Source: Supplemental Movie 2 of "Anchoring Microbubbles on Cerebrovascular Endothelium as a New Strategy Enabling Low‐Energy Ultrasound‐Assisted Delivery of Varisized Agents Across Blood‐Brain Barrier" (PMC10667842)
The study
The authors make gas-filled microbubbles about 2 µm wide, with or without a surface peptide (ApoER-Pep) designed to recognise apolipoprotein E receptors on brain microvessels. They test their use with low-energy diagnostic ultrasound at the blood-brain barrier of mice.

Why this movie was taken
It is one of two movies comparing peptide-decorated (ApoER-Pep-MB) and plain (MB) microbubbles in brain vessels of live mice, by real-time two-photon/confocal microscopy after intravenous injection. The caption does not say which type is shown here, and the frames carry no label. Blue: carboxylate-modified FluoSpheres marking the blood vessels. Red: microbubbles labelled with the dye DiI; red over blue looks magenta or pink. Single panel. The related figure covers roughly the first 10 min after injection, but this movie has no printed clock or scale bar, so its frame interval and scale are unknown. The text mentions no ultrasound for this imaging.

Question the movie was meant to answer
How does the microbubble signal in the brain vessels behave over time after injection, and where is it found?

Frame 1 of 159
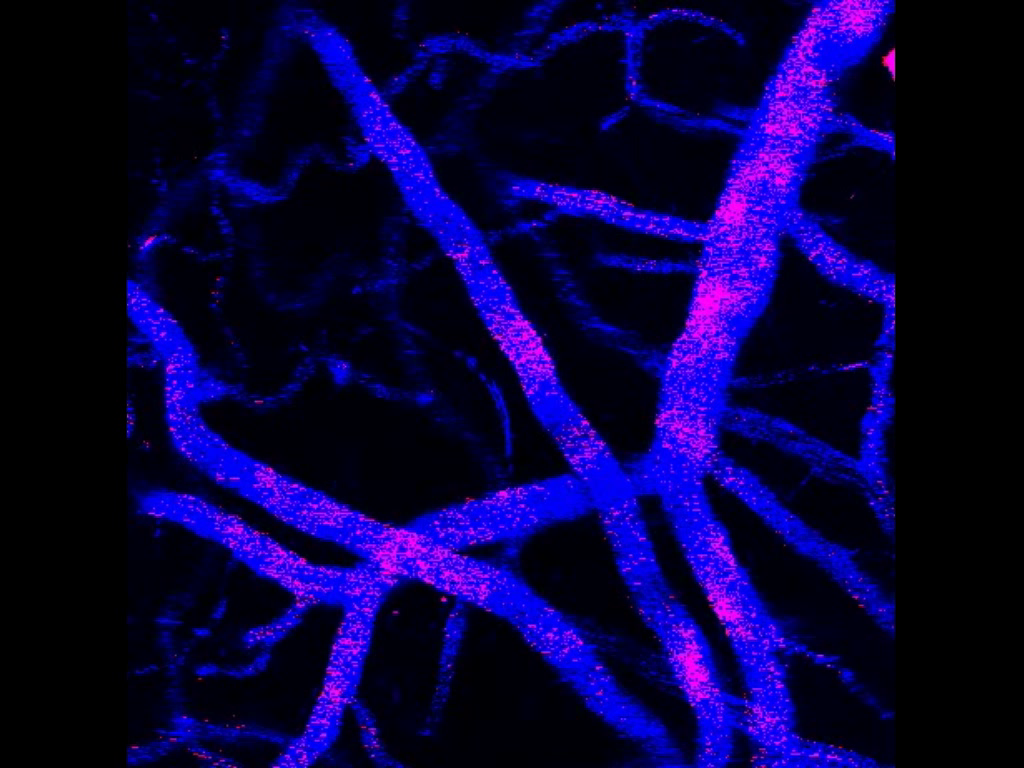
The cortical microcirculation carries blood through wide, probably surface, vessels and a mesh of finer branches, including likely capillaries. Tight junctions seal the endothelium and keep particles out of the brain tissue. Several side branches meet the widest trunk, as tributaries join a venule, but flow direction is needed to identify it. FluoSpheres mark the perfused lumens. A 2 µm bubble is smaller than a red cell, so it should pass through capillaries and, if plain, be lost as lungs, liver and spleen clear it or its gas dissolves. A peptide-bearing bubble could instead bind apolipoprotein E receptors on the luminal endothelium and stay. The movie tests which happens, without saying which bubble was injected.

At this point the bubbles have already reached the brain: DiI speckles fill much of the larger lumens, with dense patches in the trunk and other wide vessels, and are sparser in the fine ones. The speckles span the lumens rather than lining the walls, which fits bubbles suspended in blood, though a projected or thick optical section could hide wall binding. Nearly all signal lies within vessels; the few spots beside them could be bubbles in unmarked capillaries or noise, so they do not show leakage. One frame cannot separate flowing bubbles from attached ones.

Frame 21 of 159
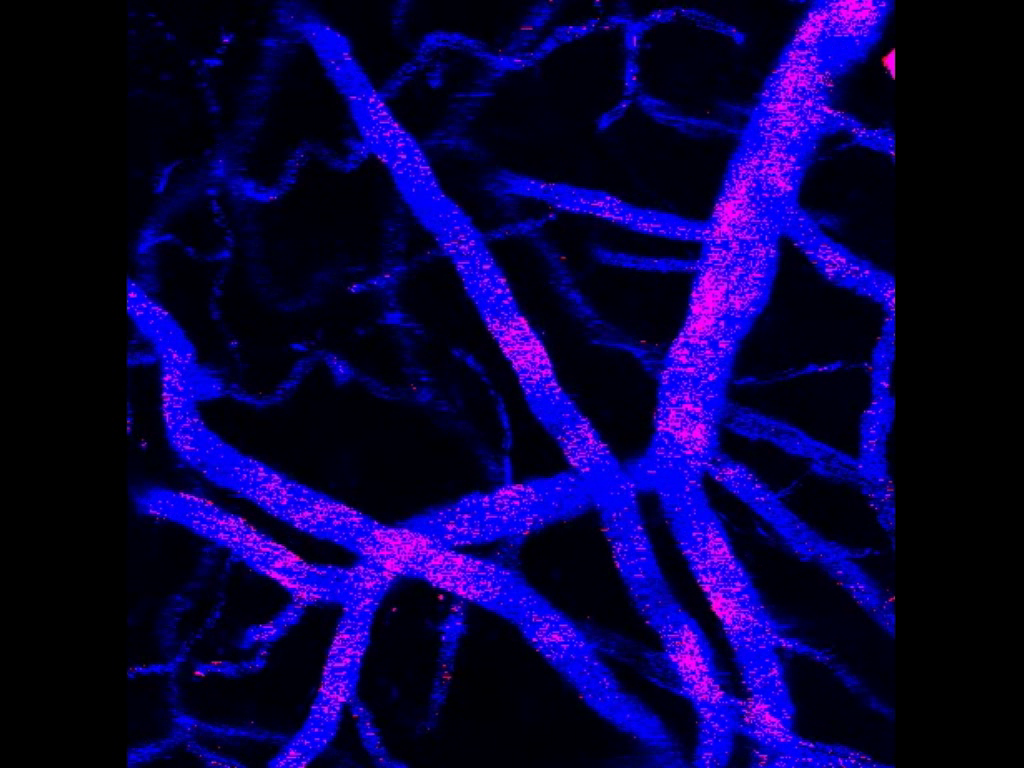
Blood still carries or holds DiI-labelled bubbles throughout this part of the cortex, with no clear net gain or loss, so neither washout nor progressive capture is evident yet. The broken FluoSphere signal in the finest branches shifts from frame to frame, as expected if beads pass between red cells in perfused capillaries.

In the larger lumens, individual DiI speckles reshuffle while the dense patches keep their places in the trunk, the long straight vessel and the lower vessel crossing. A bolus of free bubbles should move downstream. Fixed patches could mean bubbles held on the endothelium, but also steady passage through segments detected better because of depth or vessel overlap, or FluoSphere bleed-through. The speckles do not collect along the walls, so binding remains unproven.

One correction: the two spots just outside the vessels near that crossing recur in place, so random noise is unlikely; they could be lodged bubbles or a static fluorescent source, and they do not spread like a leak.

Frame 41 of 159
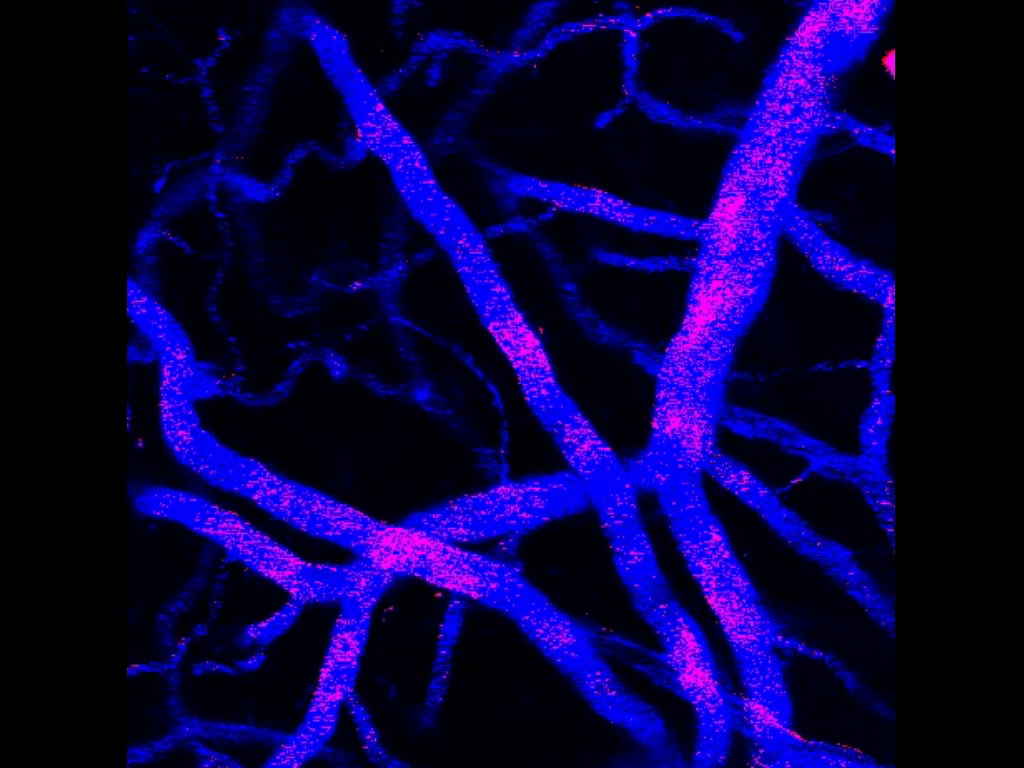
Blood keeps passing DiI-labelled bubbles through this network, and the larger vessels show no lasting gain or loss. In the fine branches, isolated DiI streaks come and go without building up, which suggests that most bubbles there are passing through rather than lodging. The thin curved capillary left of the long straight vessel shows FluoSpheres in short, changing segments and now along most of its arc. Beads probably travel in the plasma gaps between red cells.

One focus behaves differently. Near frame 34 a compact DiI cluster appears on the margin of the long straight vessel, where the tortuous capillary meets it, and it is still there in every view since. A bubble or small clump lodged or bound at the vessel mouth would do this; a fixed fluorescent cell coming into focus could too.

The dense DiI patches still hold their places. Vessel overlap alone explains them less well: where the straight vessel crosses the branch beside the trunk, DiI is sparse. Local retention, depth-dependent detection and stable flow patterns all remain possible. The spots outside the lower vessel crossing persist without spreading, so there is still no sign of escape into the tissue.

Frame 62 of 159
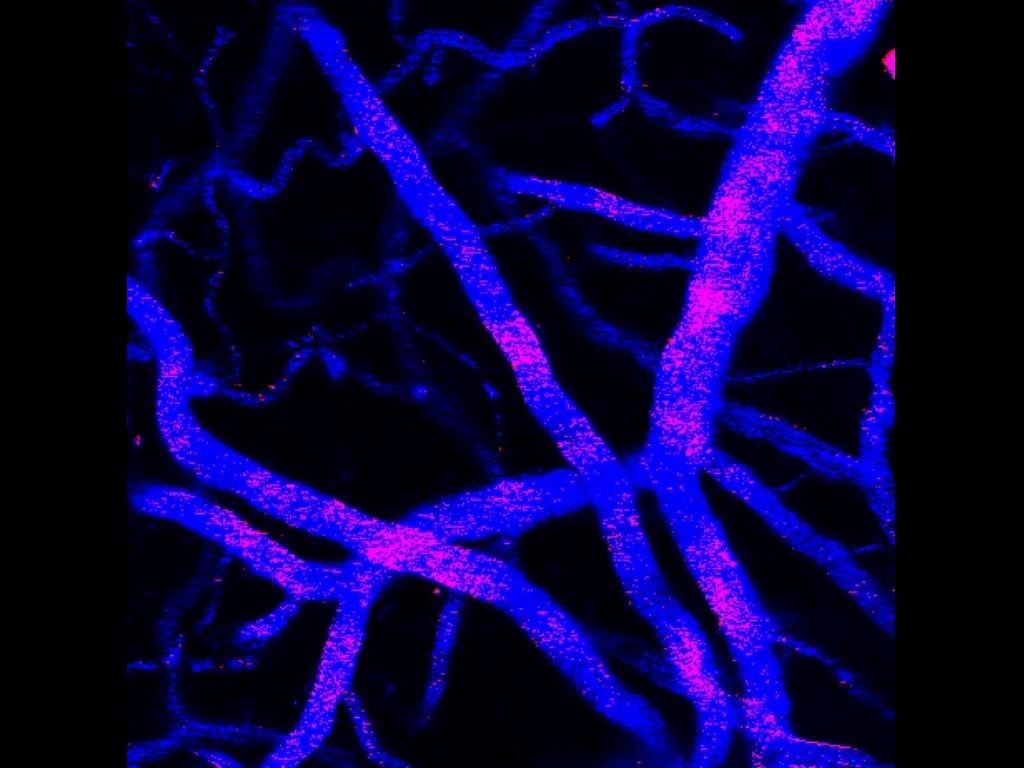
Capillary flow keeps fluctuating while the bubble load in the larger vessels stays roughly steady. The thin curved capillary beside the long straight vessel fills with FluoSpheres along much of its arc in some views and holds only faint dots in others. Its neighbours keep their brightness, so uneven delivery of beads between red cells explains this better than focal drift. A DiI cluster lies within this capillary near frame 42, and another appears for a single view, frame 45, where it meets the wider branch. That fits bubbles passing rather than binding stably.

By contrast, the DiI cluster on the margin of the long straight vessel stays throughout, so it remains the best candidate for a lodged or bound bubble.

The dense patches in the trunk, straight vessel and lower crossing neither spread nor move downstream, so retention and steady replenishment remain unresolved. Near the trunk's lower end, DiI traces one margin of a branch; this could be wall-associated bubbles or a marginal stream, and needs to persist to suggest binding.

Of the two spots outside the crossing, the one beside the small side branch is present in every view. The fainter one recurs in most views but is missing in the last, so it too holds its place for many frames.

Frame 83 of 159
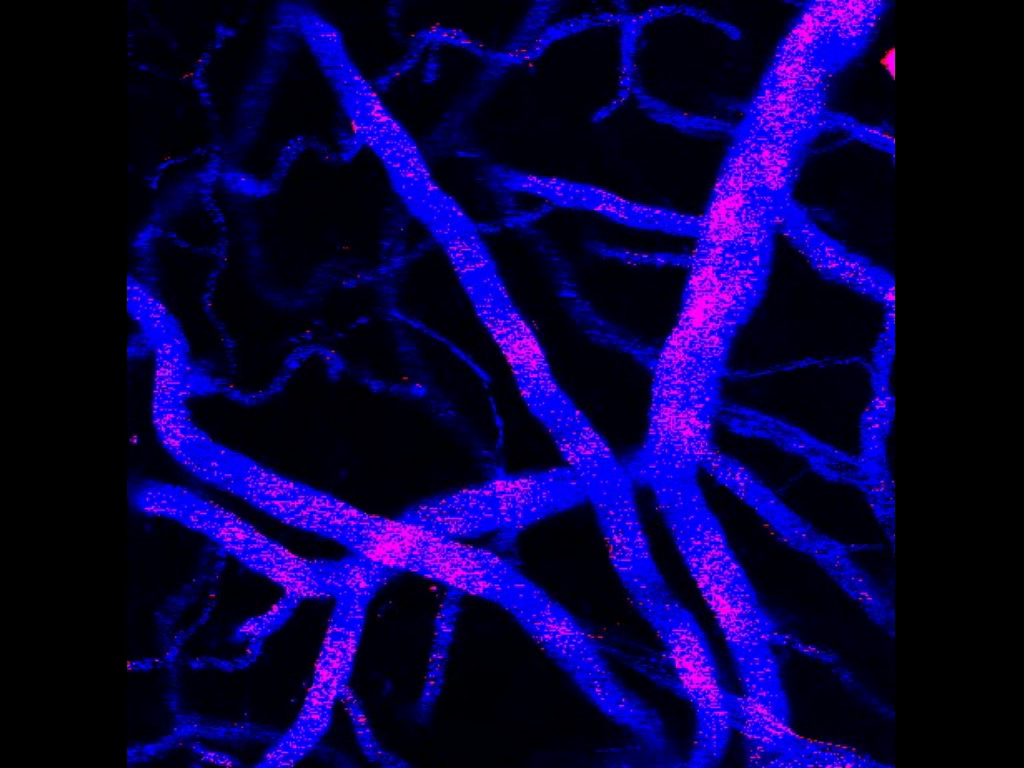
Blood still delivers beads and bubbles without a sustained change in the larger-vessel bubble load, so neither clearance nor progressive capture is evident. The bead pattern in the thin curved capillary is renewed between successive views. In cortical capillaries, fresh cell shadows in every frame mark normal flow, and a stall keeps the same shadows (PMC10495839), so a plug is unlikely. DiI dots in the fine branch right of the trunk likewise come and go, probably bubbles in transit.

The DiI cluster on the margin of the long straight vessel grows clearly after about frame 68 and stays large to frame 83, moving with the vessel as the tissue drifts. This fits more bubbles lodging or binding where the tortuous capillary joins; a shift in focus could also enlarge it. The spot beside the lower crossing also moves with the tissue. Two fainter foci now recur just outside the wider branch below that crossing, where faint FluoSphere-channel spots were already present, so a structure entering focus is likelier than escaped bubbles.

DiI along the branch margin near the trunk's lower end fades and returns, which favours intermittent passage over stable wall binding. Since the start, the wall of the long straight vessel has slid along its axis by about a fifth of its width, yet its dense patch has not moved with it. Bubbles fixed to the wall should have moved too, so detection or stable flow now explains that patch better.

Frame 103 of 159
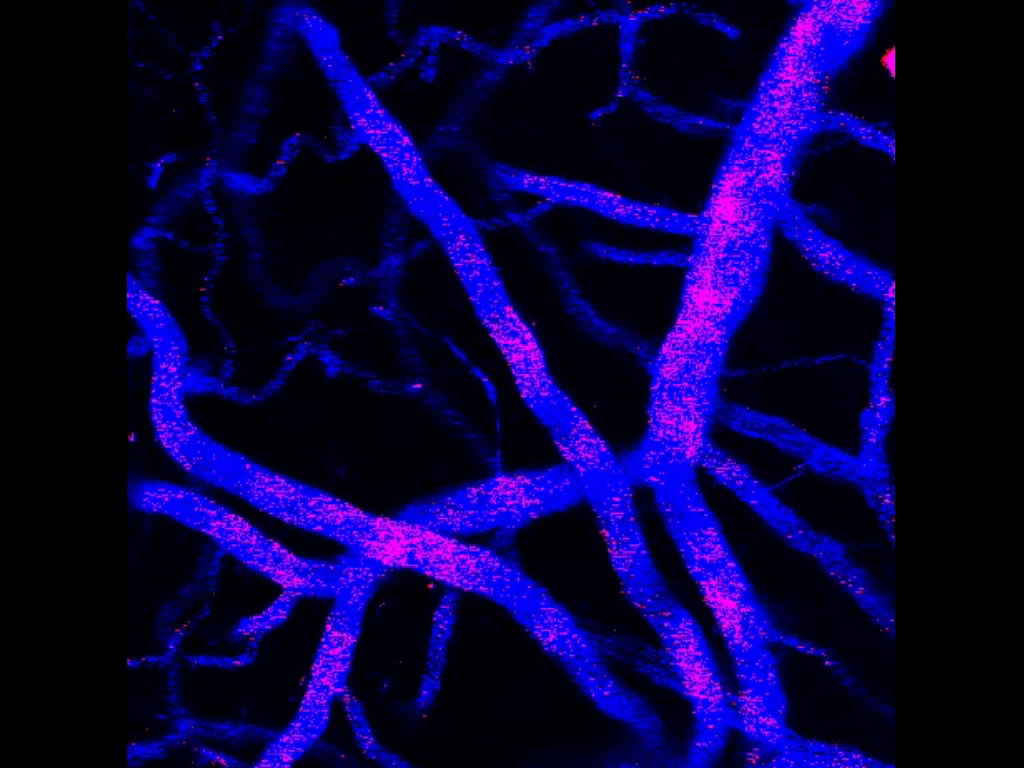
Bubbles continue to circulate or be replenished here with no net gain or loss. A DiI streak crosses the fine branch right of the trunk, and near frame 94 a long thin one lies along a fine vessel between the two lower vessels; both are gone by the next distinct view, so fine-vessel transport remains brief. The thin curved capillary again alternates between filled and broken. The short capillary loop near the far left margin, visible in many earlier views, keeps its FluoSpheres while DiI enters and leaves it, probably passing bubbles.

The DiI cluster on the margin of the long straight vessel stays large until about frame 91, then shrinks to a small remnant that is still in place at frame 103. Partial release or breakdown of a lodged clump would explain this, as would a focal shift. The spot beside the lower crossing remains.

In the upper and middle trunk, DiI is denser toward one side, leaving much of the opposite margin marked mainly by FluoSpheres; between these stretches and at the trunk's lower end the two sides are more even. Tributary streams that stay unmixed in laminar flow could produce this, as could vessel depth. Uniform binding around the wall is not evident.

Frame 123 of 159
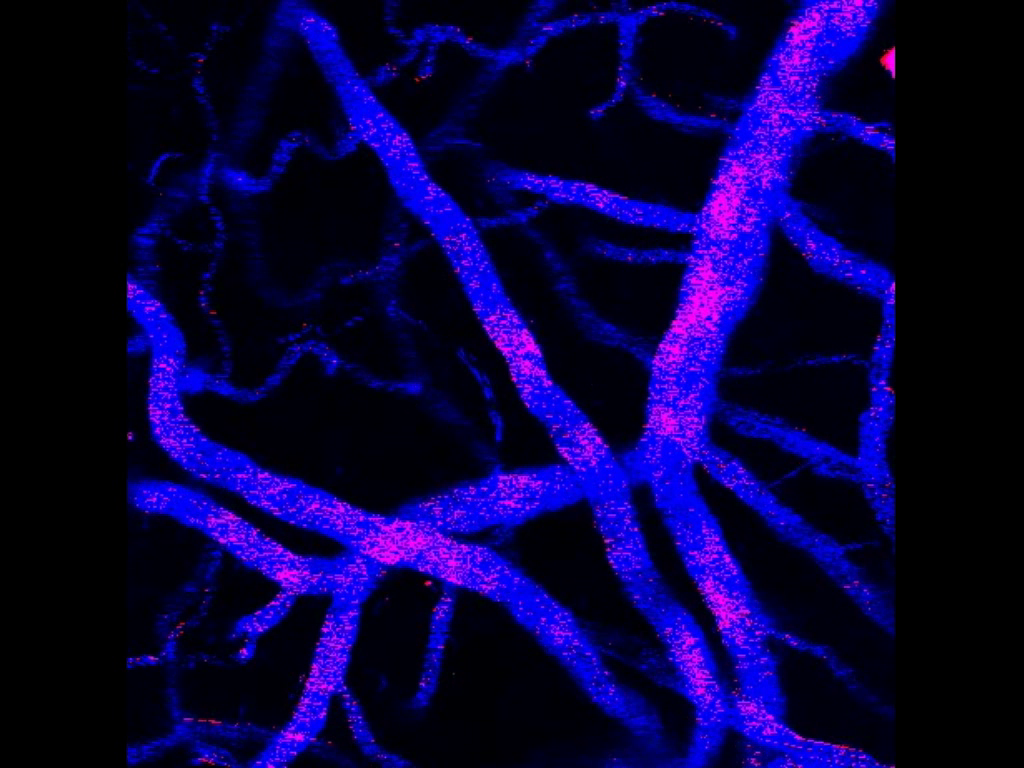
The bubble load in the larger vessels is still holding steady. The dense DiI patches in the trunk, long straight vessel and lower crossing keep their places, but the speckles within them are renewed in every view. An object that stays put, such as the DiI-positive body at the right edge, repeats from view to view; these speckles do not. That fits moving bubbles or detection noise and gives no support for a large attached fraction beneath them.

In the fine vessels, passage remains brief. A compact DiI cluster appears near frame 105 where the thin curved capillary meets the wider branch and is soon gone. The DiI focus at the end of the tortuous capillary vanishes early in the interval, and the far-left loop loses its DiI but keeps a FluoSphere arc. The curved capillary fragments, fades and refills, ending as separated segments, so it is not lastingly plugged.

The small DiI cluster on the margin of the straight vessel persists and brightens for a single view, at frame 110, perhaps as another bubble pauses there.

The spot beside the lower crossing persists without spreading and drifts with the tissue. The intense body at the right edge does not follow that drift, unlike the trunk beside it, so it probably lies outside the tissue or is an imaging mark, and says nothing about binding.

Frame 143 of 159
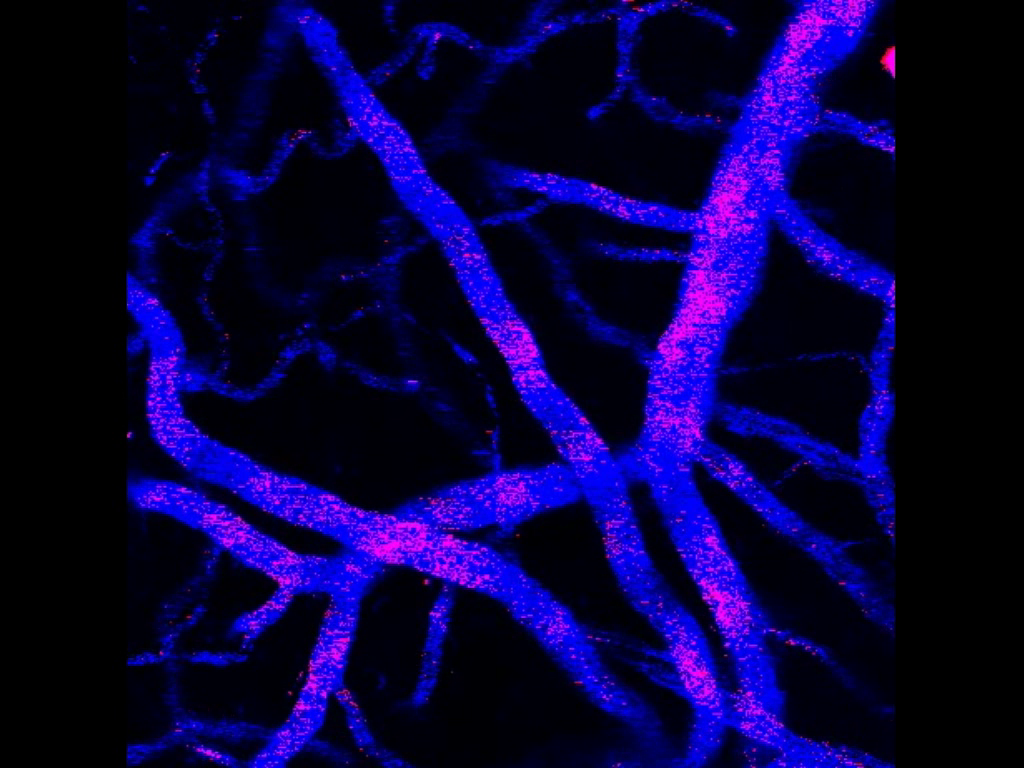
Blood continues to circulate bubbles through the larger vessels with no sustained gain or loss. The fine vessels still show brief passages: one DiI streak appears between the lower vessels near frame 125, a row of DiI marks follows the tortuous capillary at about the same time, and another streak crosses a bottom-left branch; each is gone by the next distinct views. The thin curved capillary fades to dots, refills along shifting stretches of its arc and breaks up again, so its perfusion still fluctuates.

Capillaries have the most endothelial surface per volume of blood, so strong receptor capture should gradually enrich DiI there. Across the fine vessels as a whole, DiI still covers only about 0.5% of their area, as at the start, which favours a mainly circulating pool, although weak binding or dim signal from deep capillaries could be missed. One small branch below the lower crossing is an exception: its DiI has risen about fourfold since the start. Its speckles are still renewed in each view, so altered flow or the branch's shift in depth and position fits better than capture.

The remnant on the margin of the straight vessel and the spot beside the lower crossing persist, without visible spread into tissue.

DiI returns intermittently near the tortuous capillary's far end, so that focus is not a single passage; successive bubbles, or one held there and detected unevenly, could explain it.

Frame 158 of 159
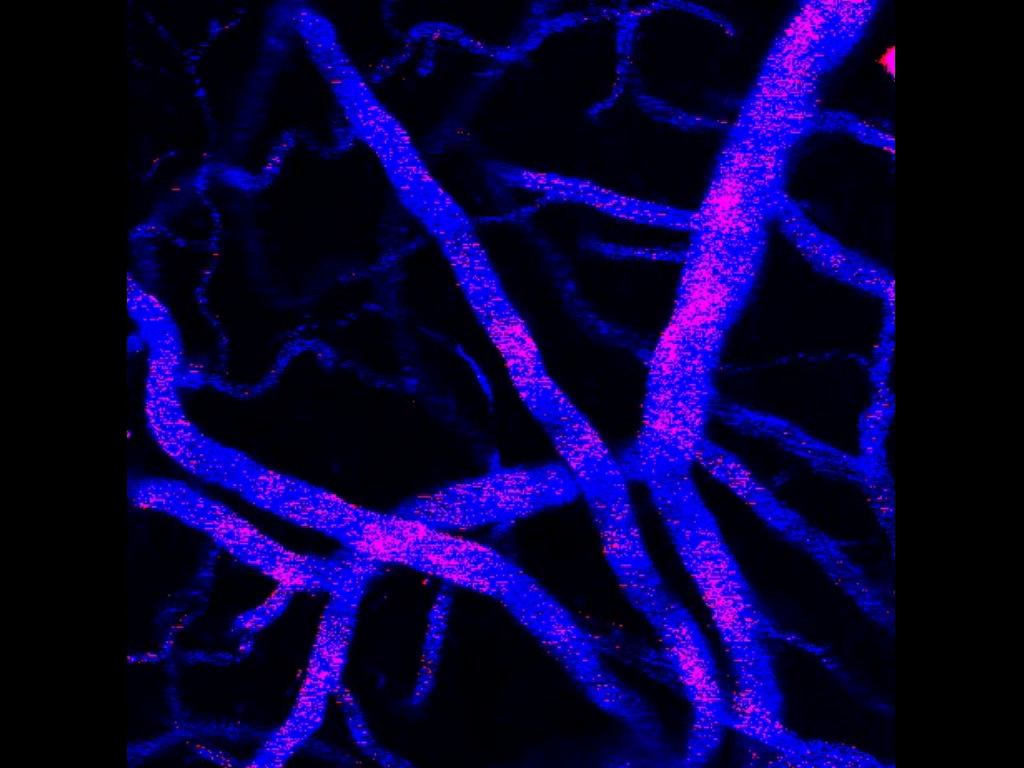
Blood keeps the DiI signal inside the vessels to the end: DiI covers about 22% of the large lumens at start and finish, with a small rise between, and about 0.5% of fine vessels throughout. The thin curved capillary still has intermittent bead delivery: FluoSpheres fill its lower arc, shrink to a short segment, nearly vanish, then return along different stretches. DiI at the tortuous capillary's far end flickers and is absent at the close, which favours transient passage over firm attachment there.

The DiI remnant on the margin of the long straight vessel weakens and is almost gone in the last views. It held its place on the vessel for about 120 frames, the clearest candidate here for a bubble held against flow and then lost, though drift out of focus could contribute.

By now the walls of the long straight vessel and of the trunk's lower continuation have slid along their axes by roughly a third to two-fifths of their widths, yet their dense patches have scarcely moved. Wall-bound bubbles would have travelled with the wall, so local detection or a stable flow pattern is the better reading. The spot beside the lower crossing does move with the tissue and does not spread.

One caution: earlier notes treated the speckles as a bubble count, but fast flow under a scanning beam, detector noise or FluoSphere bleed-through could also make this grain, so steady DiI only suggests a steady bubble load.

Overall, the movie best supports a persistent, largely circulating pool with little retention. Without a clock or label, it cannot show how long bubbles last or which type was injected.

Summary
The cortical microcirculation moves blood through wide vessels and a finer, probably capillary, network, while endothelial tight junctions normally keep particles out of the tissue. FluoSpheres mark the perfused lumens. DiI is already present in frame 1, so bubble arrival was not captured. DiI then covers about 22% of the large lumens early, 24% midway and 22% at the end, with no washout or build-up. Its densest patches, in the trunk, long straight vessel and lower crossing, stay in place while their grain is renewed in every view. Along the straight vessel and the trunk's lower continuation, the walls slide by roughly a third to two-fifths of a vessel width, and the patches do not go with them. That argues against bubbles fixed to the wall; detection differences or stable flow fit better, with bleed-through or noise possibly contributing.

In fine vessels, DiI appears briefly and covers about 0.5% of their area throughout; one small branch below the lower crossing gains DiI about fourfold, but with moving grain. The thin curved capillary is nearly empty in frame 3, nearly continuous in frame 41 and in segments in frame 123, so bead delivery fluctuates, probably as red cells and plasma gaps alternate. No DiI spreads into tissue. Without a clock, and with 22 repeated frames from frame 61 on, frame numbers cannot be converted to minutes.

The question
Partly answered. The DiI signal persists at a roughly steady level and lies almost entirely within FluoSphere-marked vessels, most densely in wide ones (frames 1, 41, 83, 123 and 158). Fine vessels as a whole show no progressive enrichment and no spreading leak is seen. The best reading is a largely circulating pool with little retention. The companion movie shows how retention would look: its DiI coverage rises about threefold and gathers into lasting, elongated deposits in a wide vessel, and FluoSphere dots appear outside the vessels. This movie shows neither, so it is probably the plain-bubble movie; that is a guess, because the caption does not say and imaging settings may differ. Steady DiI need not mean intact bubbles: in other work, bubble gas washed out with half-lives of minutes while labelled shell remnants lasted far longer in blood (PMC10811482). How long bubbles last and whether they bind apolipoprotein E receptors need a clock, bubble labels, matched settings and a DiI-free control.

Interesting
1. One DiI cluster appears on the margin of the long straight vessel, where the tortuous capillary meets it, near frame 34. It grows until about frame 91, shrinks, brightens for one view at frame 110 and is almost gone by frame 158, moving with the vessel throughout. This could be a clump held against flow and then released, so even a mainly circulating pool may lodge at junctions; a focal shift could mimic part of it. Persistence: confident; cause: moderate. Faster imaging with depth stacks would test it.

2. DiI is denser toward one side of the upper and middle trunk, and this bias follows the lumen sideways as the tissue drifts (frames 1, 83, 158). Tributary streams that remain unmixed could cause this, supporting a venule, but vessel depth could too. Pattern: fairly confident; cause: low. Depth stacks, flow-direction measurements and a freely flowing DiI-channel tracer would separate these.

3. A compact spot beside the lower crossing and a fainter one outside the far-left bend persist from frame 1 to the end and move with the tissue, so they belong to it: a lodged bubble or an autofluorescent perivascular cell. Being there from the first frame does not separate these. The bright body at the right edge does not move with the tissue and is probably not part of it. Persistence: confident; identity: low. Pre-injection imaging, emission spectra and perivascular macrophage labelling would help.

